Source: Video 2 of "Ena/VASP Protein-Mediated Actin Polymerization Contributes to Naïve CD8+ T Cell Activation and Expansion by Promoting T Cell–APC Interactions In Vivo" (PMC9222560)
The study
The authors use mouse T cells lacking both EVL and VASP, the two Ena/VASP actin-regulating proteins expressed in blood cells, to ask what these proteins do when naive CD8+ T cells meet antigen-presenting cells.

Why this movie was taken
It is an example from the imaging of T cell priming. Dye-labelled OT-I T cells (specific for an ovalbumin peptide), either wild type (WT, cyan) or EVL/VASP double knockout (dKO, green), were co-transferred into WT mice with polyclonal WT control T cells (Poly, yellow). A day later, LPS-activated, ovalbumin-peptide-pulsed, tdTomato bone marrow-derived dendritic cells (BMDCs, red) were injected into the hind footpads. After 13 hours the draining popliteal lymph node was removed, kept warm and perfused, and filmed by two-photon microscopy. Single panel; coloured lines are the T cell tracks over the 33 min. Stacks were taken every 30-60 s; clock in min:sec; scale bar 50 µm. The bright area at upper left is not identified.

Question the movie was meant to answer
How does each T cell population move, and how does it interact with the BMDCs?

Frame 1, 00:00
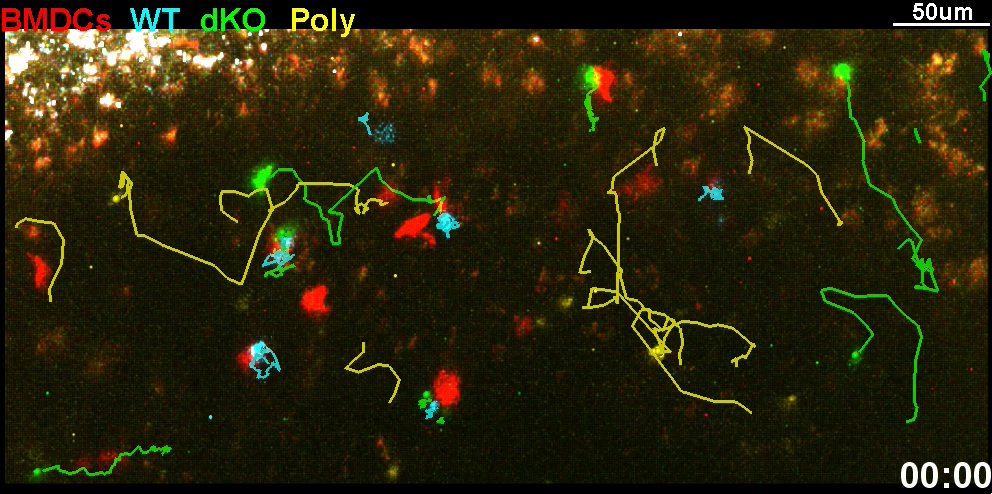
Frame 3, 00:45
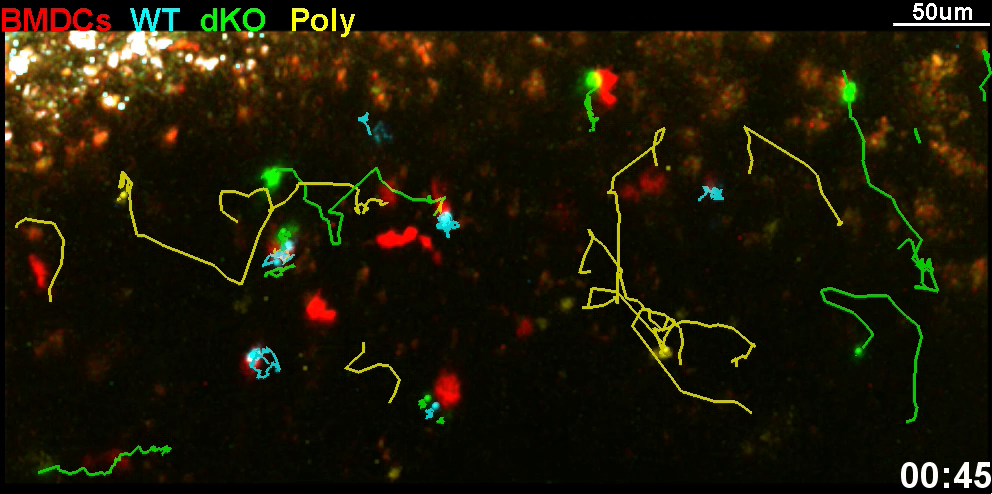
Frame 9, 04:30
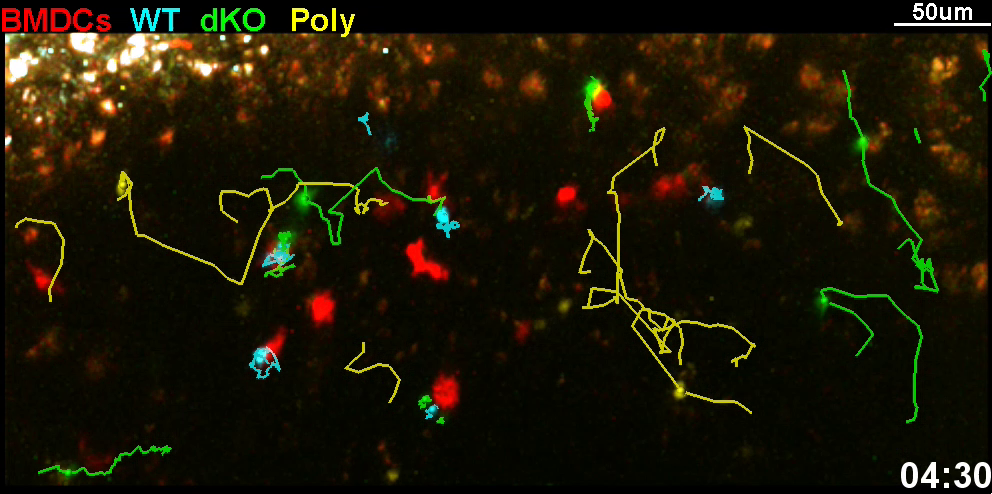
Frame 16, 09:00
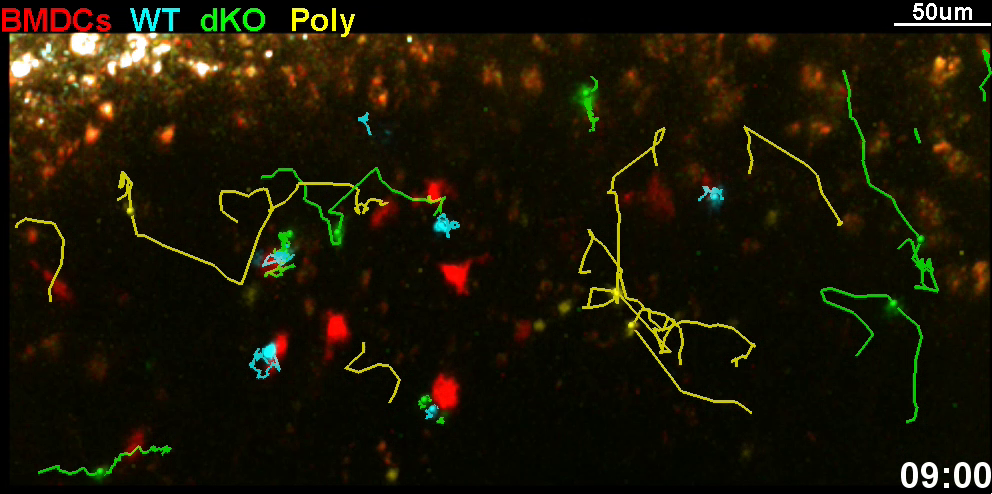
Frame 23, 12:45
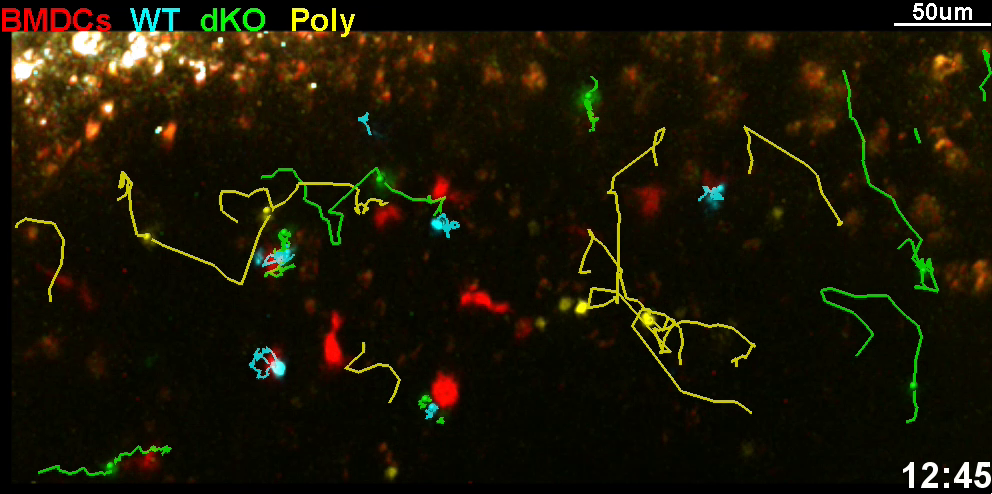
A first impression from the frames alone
Durable dKO contacts occur only on BMDCs that WT cells also use; dKO cells alone on a BMDC part from it. Seen: dKO cells in the two mixed clusters stay to 33:00. The captured dKO cell stays about 17 min on a BMDC that also touches a parked WT cell around 17:15. The two dKO cells whose BMDC carries no labelled WT cell both part visibly (24:00 and 28:30-29:15). That is three shared BMDCs with holding and two unshared ones with parting. Inference: WT neighbours may stabilise mutant contacts in trans, for example by anchoring or conditioning the BMDC, or through T-T adhesion. Alternatively, WT cells may mark the BMDCs with most peptide or least movement. If real, co-transfer in the same node could mask part of the dKO defect. The sample is tiny, and BMDC mobility is confounded with sharing.

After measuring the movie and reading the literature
Mutant T cells also hold dendritic cells alone
In this movie the mutant T cells that held on without a break did share their dendritic cell with a normal T cell, but in the paper's other priming movie two of two mutant cells that caught a dendritic cell with no labelled normal T cell seen on it also held it for over ten minutes, so a normal neighbour is not required.

T cells lacking EVL and VASP are poor at turning a first touch of a dendritic cell into a stable contact. The first reader saw that mutants which stayed were on BMDCs also used by wild-type cells, while two mutants alone on a BMDC parted, and proposed that wild-type neighbours help. The decisive tests, mutant-only recipients and all fields scored for sharing, cannot be run from the files. The test that can be run, the second priming movie, goes against the strict claim.

In this movie the pattern is partly there. With one mask rule for all pairs, the lower-right mutant is beside its shared BMDC in 45 of 45 time points and the captured mutant in 24 of 24; the left cluster is hidden by painted tracks. Both solitary mutants part at some time: the upper one is in contact to 8:15, unscorable while its BMDC is dim, mostly in contact from 18:45 to 28:30, then away. The lower-left one touches and trails its BMDC, within 2 um in only 14 of 45 time points, but ends re-attached. So it is 2 of 2 against 0 of 2. The captured cell's BMDC is shared only at times, its wild-type cell being within 1.16 um in 7 of 24 time points.

In Movie 3, of five mutant tracks, two catch a BMDC with no labelled wild-type cell seen on it, and both keep it to the end: within 2 um in 37 of 39 time points over 19 minutes and in 25 of 28 over 13.5 minutes. The nearest wild-type cell is at least 19 um from the first BMDC, and at least 22 um from the second until about 28:00. Fixed random places do as well as 35 of 39 in 1.3% of trials. The unbroken run of the first pair shortens from 15 to 6.5 minutes at the strictest threshold.

Over both movies, unbroken holding beyond ten minutes is 2 of 2 shared and 2 of 4 solitary. That refutes 'only' and leaves a weaker effect untested. The causes proposed, anchoring, conditioning or T cell-T cell adhesion, were not tested at all, and BMDC mobility and peptide load remain confounded. Flattened stacks and invisible endogenous T cells limit every pair.

The paper pools 128 mutant and 130 wild-type cells and finds contacts of at least 30 minutes equally frequent, so durable mutant contacts are expected. In what I read and viewed (Figures 2 and 3, Supplementary Figure 2) it does not sort contacts by neighbour. T cells aiding each other through a shared dendritic cell is a known idea. I read this as a small-sample grouping (about 80%).

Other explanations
1. BMDC quality or mobility explains what is left of the pattern (about 12%). For: the lower-right shared BMDC is bright, round and nearly still; the lower-left one walks away from its dKO cell. Against: 2 of 2 Movie 3 pairs hold on to moving, shape-changing BMDCs. Peptide load was not measured and mobility was not tested as a covariate.

2. WT neighbours lengthen dKO contacts in trans (about 6%). For: 2 of 2 shared against 0 of 2 unshared in Movie 2, and 2 of 2 against 2 of 4 over both movies. Against: the 2 solitary holds in Movie 3; the third shared case has its WT cell within 1.16 um in only 7 of 24 time points. No manipulation was made.

3. Projection or depth error. The movies are flattened. The upper BMDC's dim period could hide a break, and the partings could be partly depth. Pairs that travel together in Movie 3 make pure overlap unlikely there, but nearest-red masks do not prove that one BMDC was followed throughout; that rests on my viewing.

4. Unlabelled partners. Endogenous cells are invisible, so 'unshared' means only that no labelled WT OT-I cell was seen.

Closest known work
Nearest opened: PMC9222560 (source). Same cells and movie; long (>=30 min) dKO contacts are already reported to be as frequent as WT ones. Left as new: only the unasked question of whether sharing a BMDC changes dKO contact length; no positive finding.

PMC6682365 (opened in passages): T cell contacts with peptide-pulsed BMDCs in popliteal nodes, WT and ICAM-1/2-deficient BMDCs co-transferred; 46% fewer stable conjugates, similar contact durations in early imaging. Same kind of assay; CD4 cells, mutation in the dendritic cell, and no neighbour test in the passages read.

PMC4629691 (opened in passages): review whose abstract says CD8 T cells are recruited to DC-CD4 T cell clusters, so one T cell aiding another at a shared DC is a known idea. Not an adhesion mutant.

Not opened, abstracts only: PMC6143661 (LFA-1/ICAM-1-dependent CD8 aggregates in tumours); PMC10600134 (a CD4 synapse changes the DC and improves CD8 priming).

No paper testing WT rescue of a mutant T cell's contact on the same DC was found in six searches; the index is open-access abstracts only, so absence is weak evidence.

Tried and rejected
My own first arguments that fell: 'the third BMDC is hardly shared, 2 of 24' used a mask and cut-off stricter than the one used for dKO cells; the uniform rule gives 7 of 24 at 1.16 um and 13 of 24 at 2 um. 'The upper solitary contact outlasts the shared one' needs the unscored 9:00-18:00 gap to be contact, which is not shown; its longest unbroken measured run is 12 time points, against 24 for the captured cell.

Other results against my reading: lower-left cell <=2 um in only 14 of 45; Movie 3 pair 1 falls to 32 of 39 and a 6.5 min unbroken run at the strictest threshold; pair 2 has gaps of 2.3, 3.6 and 2.5 um early on.

A loose red threshold for the dim period failed its null (78% against 76%). The first upper segmentation caught an orange autofluorescent cell (redone). dKO masks before 15:45 in a check caught the track and were ignored. A check gave no output and was replaced by a check. No significance test: too few pairs, and several are cut off by the movie ends.

